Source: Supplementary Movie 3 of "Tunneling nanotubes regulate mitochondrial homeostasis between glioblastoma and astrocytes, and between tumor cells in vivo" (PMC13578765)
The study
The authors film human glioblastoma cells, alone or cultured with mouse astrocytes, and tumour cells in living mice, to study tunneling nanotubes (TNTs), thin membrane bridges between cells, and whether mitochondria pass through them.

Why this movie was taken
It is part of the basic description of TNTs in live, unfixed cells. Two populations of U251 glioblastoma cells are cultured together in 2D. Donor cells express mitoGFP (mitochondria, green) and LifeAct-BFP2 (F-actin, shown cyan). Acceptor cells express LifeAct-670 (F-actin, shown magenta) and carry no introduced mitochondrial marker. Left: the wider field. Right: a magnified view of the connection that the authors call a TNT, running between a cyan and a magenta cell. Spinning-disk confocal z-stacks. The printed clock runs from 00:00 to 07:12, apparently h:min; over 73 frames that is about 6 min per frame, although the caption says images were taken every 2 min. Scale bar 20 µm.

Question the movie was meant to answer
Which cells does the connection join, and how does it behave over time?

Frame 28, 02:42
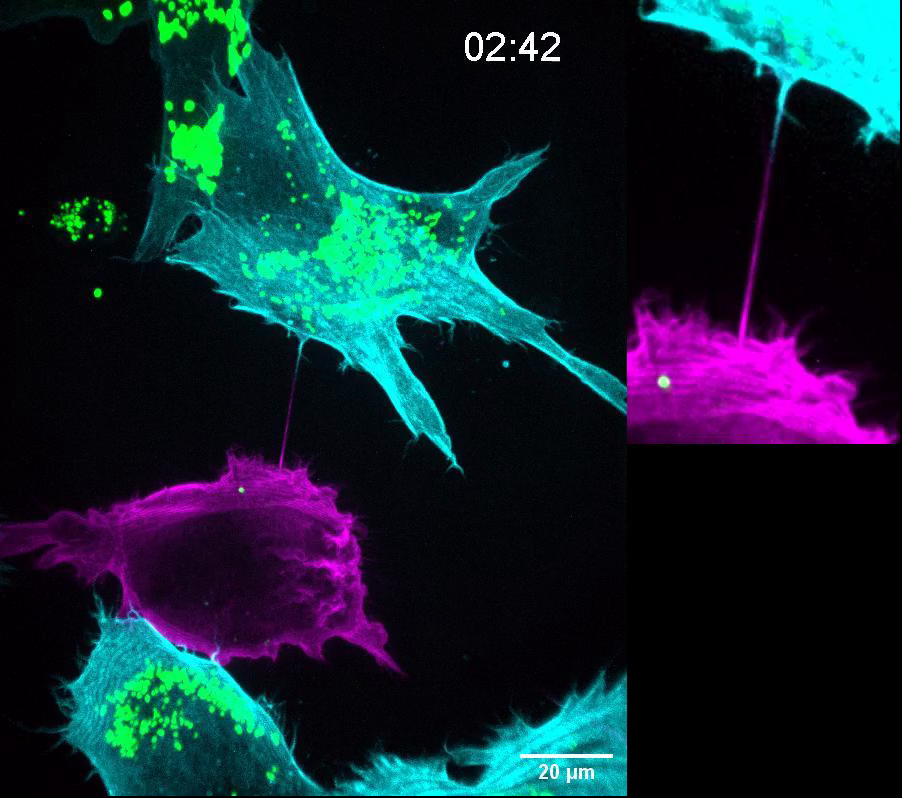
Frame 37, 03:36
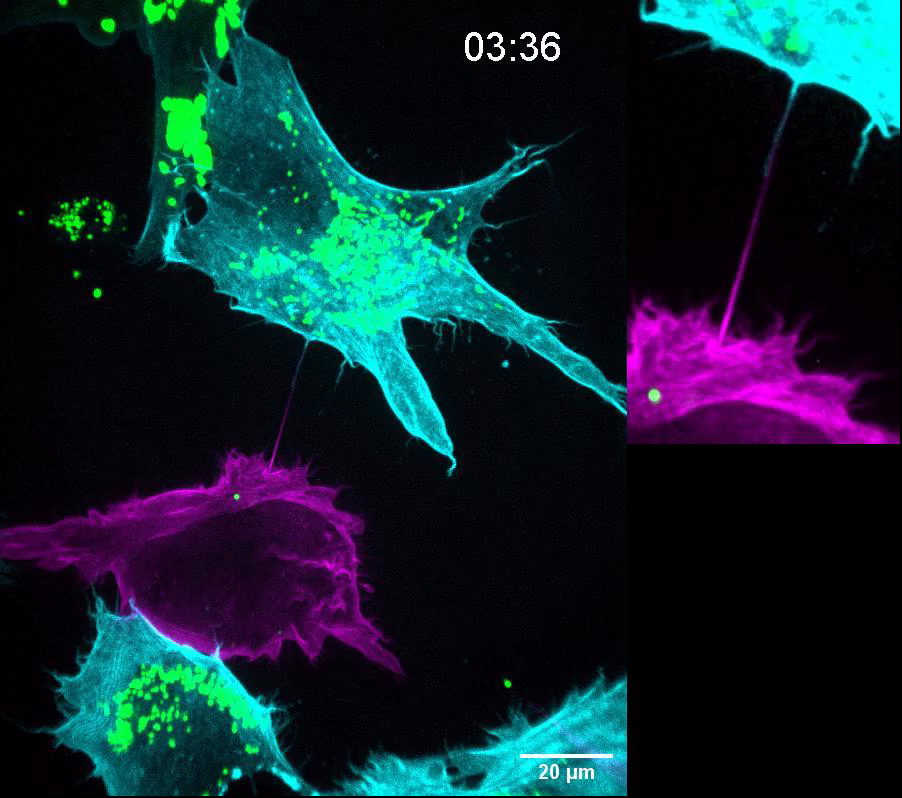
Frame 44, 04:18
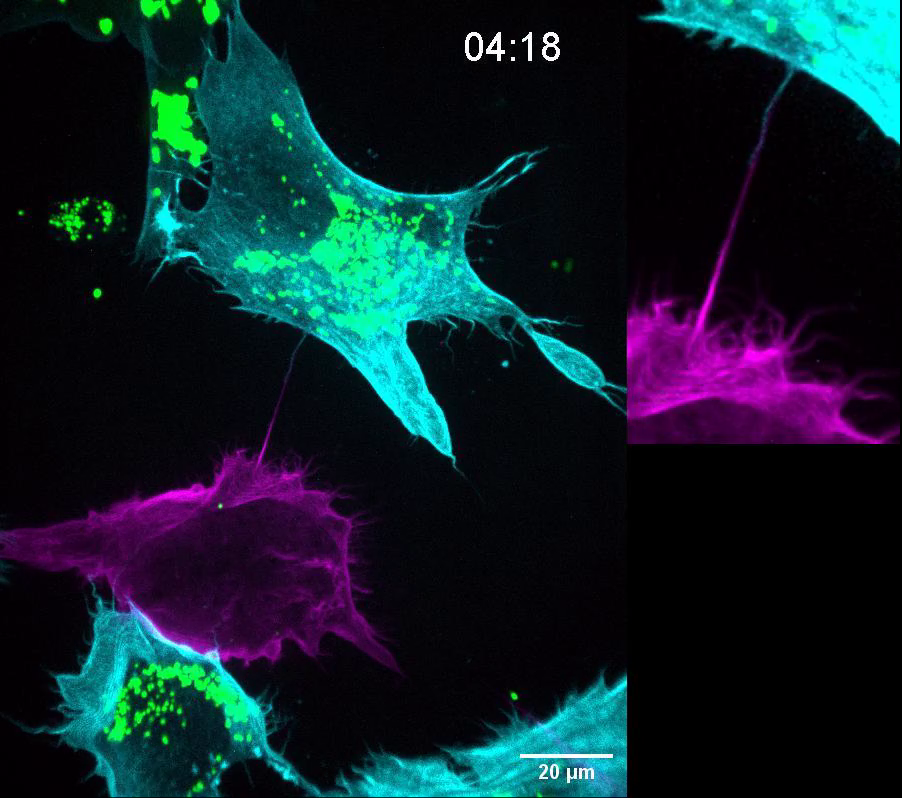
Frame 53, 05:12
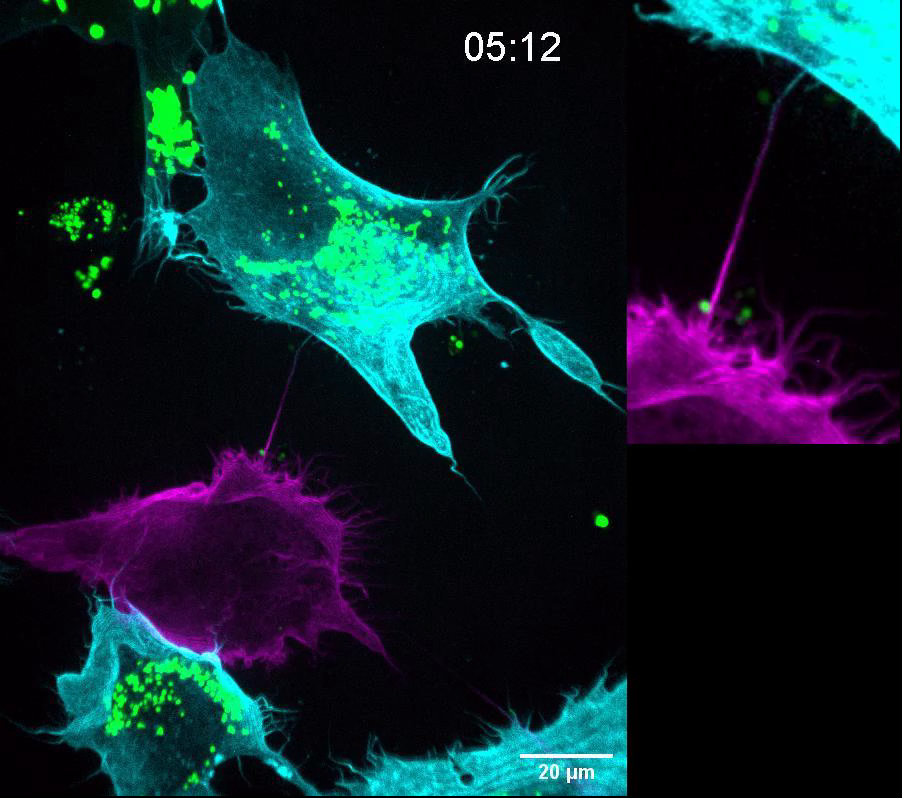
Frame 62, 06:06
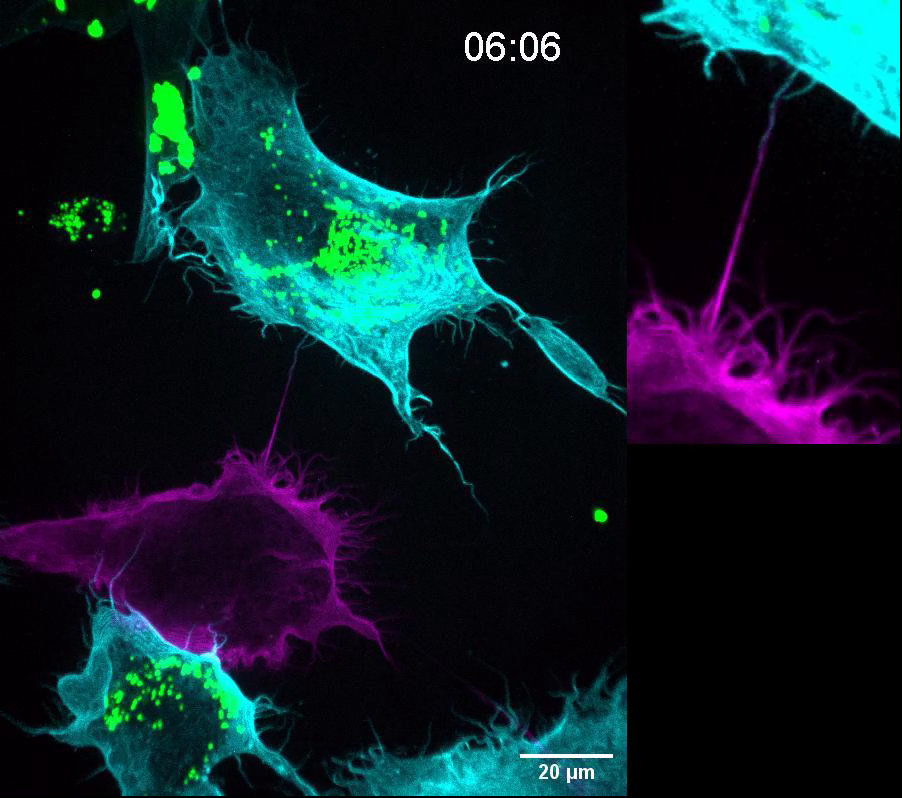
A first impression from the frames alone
A bridge first carried by acceptor actin becomes a two-cell composite, and its acceptor-actin gradient reverses. Seen: the shaft begins with LifeAct-670 and no evident BFP2, with acceptor actin strongest towards the donor. From 02:06 LifeAct-BFP2 advances from the donor edge, covers about a third of the span by 03:36, fades towards 05:54, then recovers and reaches about 12 µm by 07:12. LifeAct-670 ends up strongest at the acceptor root. Inference: which cell supports a nanotube may change over time, so a still image would assign the same link to the acceptor, to both cells, or ambiguously. Two explanations remain: a donor protrusion growing along an existing acceptor one, or donor actin entering a shared lumen. The fairly persistent front and the donor-side fluctuations lean slightly towards a separate protrusion. The first state is separated from the second by an apparent recording break.

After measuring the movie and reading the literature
Second cell's actin grows along existing nanotube
In one filmed bridge between two brain-tumour cells, the actin is at first almost all from one cell; then a protrusion of the other cell joins it and its actin comes to cover about 10–12 µm of the link, while the first cell's actin fades at that end.

This concerns one bridge (n = 1). The decisive tests of its structure, separate membrane markers, photoactivation, electron tomography and raw z-stacks, could not be run here.

The bridge joins a donor cell (LifeAct-BFP2, cyan) to an acceptor (LifeAct-670, magenta). For 18 frames its shaft carries acceptor actin, about twice as strong near the donor, with cyan at background apart from a small donor cap. A recording break follows, equal to about 15 frames of ordinary change. Afterwards the bridge is still mainly magenta, with a flat gradient. In continuous footage, at frames 22–24, a bright donor protrusion with a splayed tip meets the shaft. Its cyan reaches about 10.5 µm by frames 34–43, dims strongly around frame 57, and is 12.3 µm out at frame 73. The acceptor's actin falls about five-fold in the donor third but holds or rises at its root, so the ratio reverses from about 2.2 to 0.2–0.3. Bleaching and display gain do not explain this. This much is seen.

The mechanism is inferred. A separate donor filopodium is favoured by the free, branched tip, by a second magenta strand beside the cyan one at frame 22, and by a front sharp in 6 of 11 frames. Several measurements are weak or go the other way. The magenta strand at later frames is no brighter than compression ringing. Cyan is not measurably wavier than magenta, and the sign-changing offset lacks a noise control. The front drops below a contiguous threshold near frame 57, and green beyond it rises a few levels late. I therefore put this reading at about 75%, with a shared lumen or overlap in projection as real alternatives. Replacement of the bridge during the break is a separate 20% caveat.

Of one other testable movie, Movie 4, one shows a bridge magenta on one half and cyan on the other, thinning back towards each cell; none shows late growth along a bridge. No rule for TNTs follows from this.

The passages read in the paper use Movie 3 for a 7 h lifetime and for joining two distinct cells. Supplementary Fig. 1 was not available. The nearest paper opened already proposed iTNTs extending and retracting from opposite cells, and twisted double filopodial bridges are known through a review. What remains new is a single live, colour-assigned sequence.

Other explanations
1. Donor actin entering a shared lumen (about 13%). For: overlap of colours, front advancing from the donor edge, slight late rise beyond the front. Against: splayed free tip before extension, a front sharp in 6 of 11 frames, no rise of donor-body red. Initial filopodial contact followed by fusion is not excluded.

2. Two unrelated filopodia merely crossing or overlapping in projection (about 12%). Against: cyan stays on the shaft while the bridge tilts, frames 25–73. No z-data to test it.

3. BFP2 present from the start but below display threshold. Against: at the same gain, the shaft was 3–4 before and 40–100 after. Very weak signal cannot be excluded because the background is clipped to 0.

4. Bridge replaced during the break (about 20%, a separate caveat). For: root and tilt shift and the large scene change. Against: the root was already drifting that way; a red signal at the donor contact fades smoothly across the break (96 at frame 1, 44 at 16, 37 at 19, 32 at 22). It would not remove the change after frame 21, when a mainly magenta bridge gains cyan, but it would remove the link to the first 18 frames.

5. Bleaching or display scaling as the cause of the changes: not supported.

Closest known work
Nearest paper opened: PMC6341166 (Sartori-Rupp 2019, passages read). Same: neuronal TNTs are bundles of membrane-bound iTNTs, sometimes braided, with tips from opposite directions; it hypothesises 'a highly dynamic process that involves multiple iTNTs extending and retracting between opposite cells'. Differs: EM snapshots there. Left as new here: one live, colour-assigned sequence in which the second cell's actin arrives late on an existing bridge while the first cell's gradient reverses.

PMC13237313 (review, passages read) reports close-ended protrusions formed by twisting of a double filopodial bridge in HeLa cells; the primary paper PMC8967236 could not be opened. Same: two filopodia combined. How its timing compares is unchecked.

PMC13232226 (preprint, passages read): thin actin-only connections closed or unresolved; open TNTs hold microtubules from both cells. Differs: no actin ownership over time in the passages read.

PMC10711657 (passages read): outward actin extension; no two-cell actin history in the passages read.
PMC13105407 (passages read): only cites the double-bridge paper in what I read.
PMC8960877 (not opened, abstract in search): filopodia twist, coil and buckle.

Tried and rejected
- First tracing jumped to neighbouring filopodia from about frame 34; replaced. The second still fails at the donor edge in frame 23 and the acceptor root in frame 19; those values are not used.
- 'Magenta is straighter than cyan': withdrawn; measured waviness does not show it.
- 'Separate magenta strand through frames 22–28': narrowed to frame 22.
- 'Front sharp and unbroken for over 4 h': narrowed; see frames 57–62.
- Inset rescaling as the cause of BFP2 recovery: rejected.
- Reversal only across the break: rejected.
- Movie 4 profiles: frame 1 usable (red 228 to 29, green 12 to about 200), yet red stays above 25 along 64 of 76 px, so the halves are not cleanly exclusive, or red leaks under bright cyan. Frames 2–6 used hand-set endpoints that miss the shaft in places; only the images are used.
- Movie 20 too crowded; Movie 19 (opened, a check, not viewed) has one actin label by its legend.

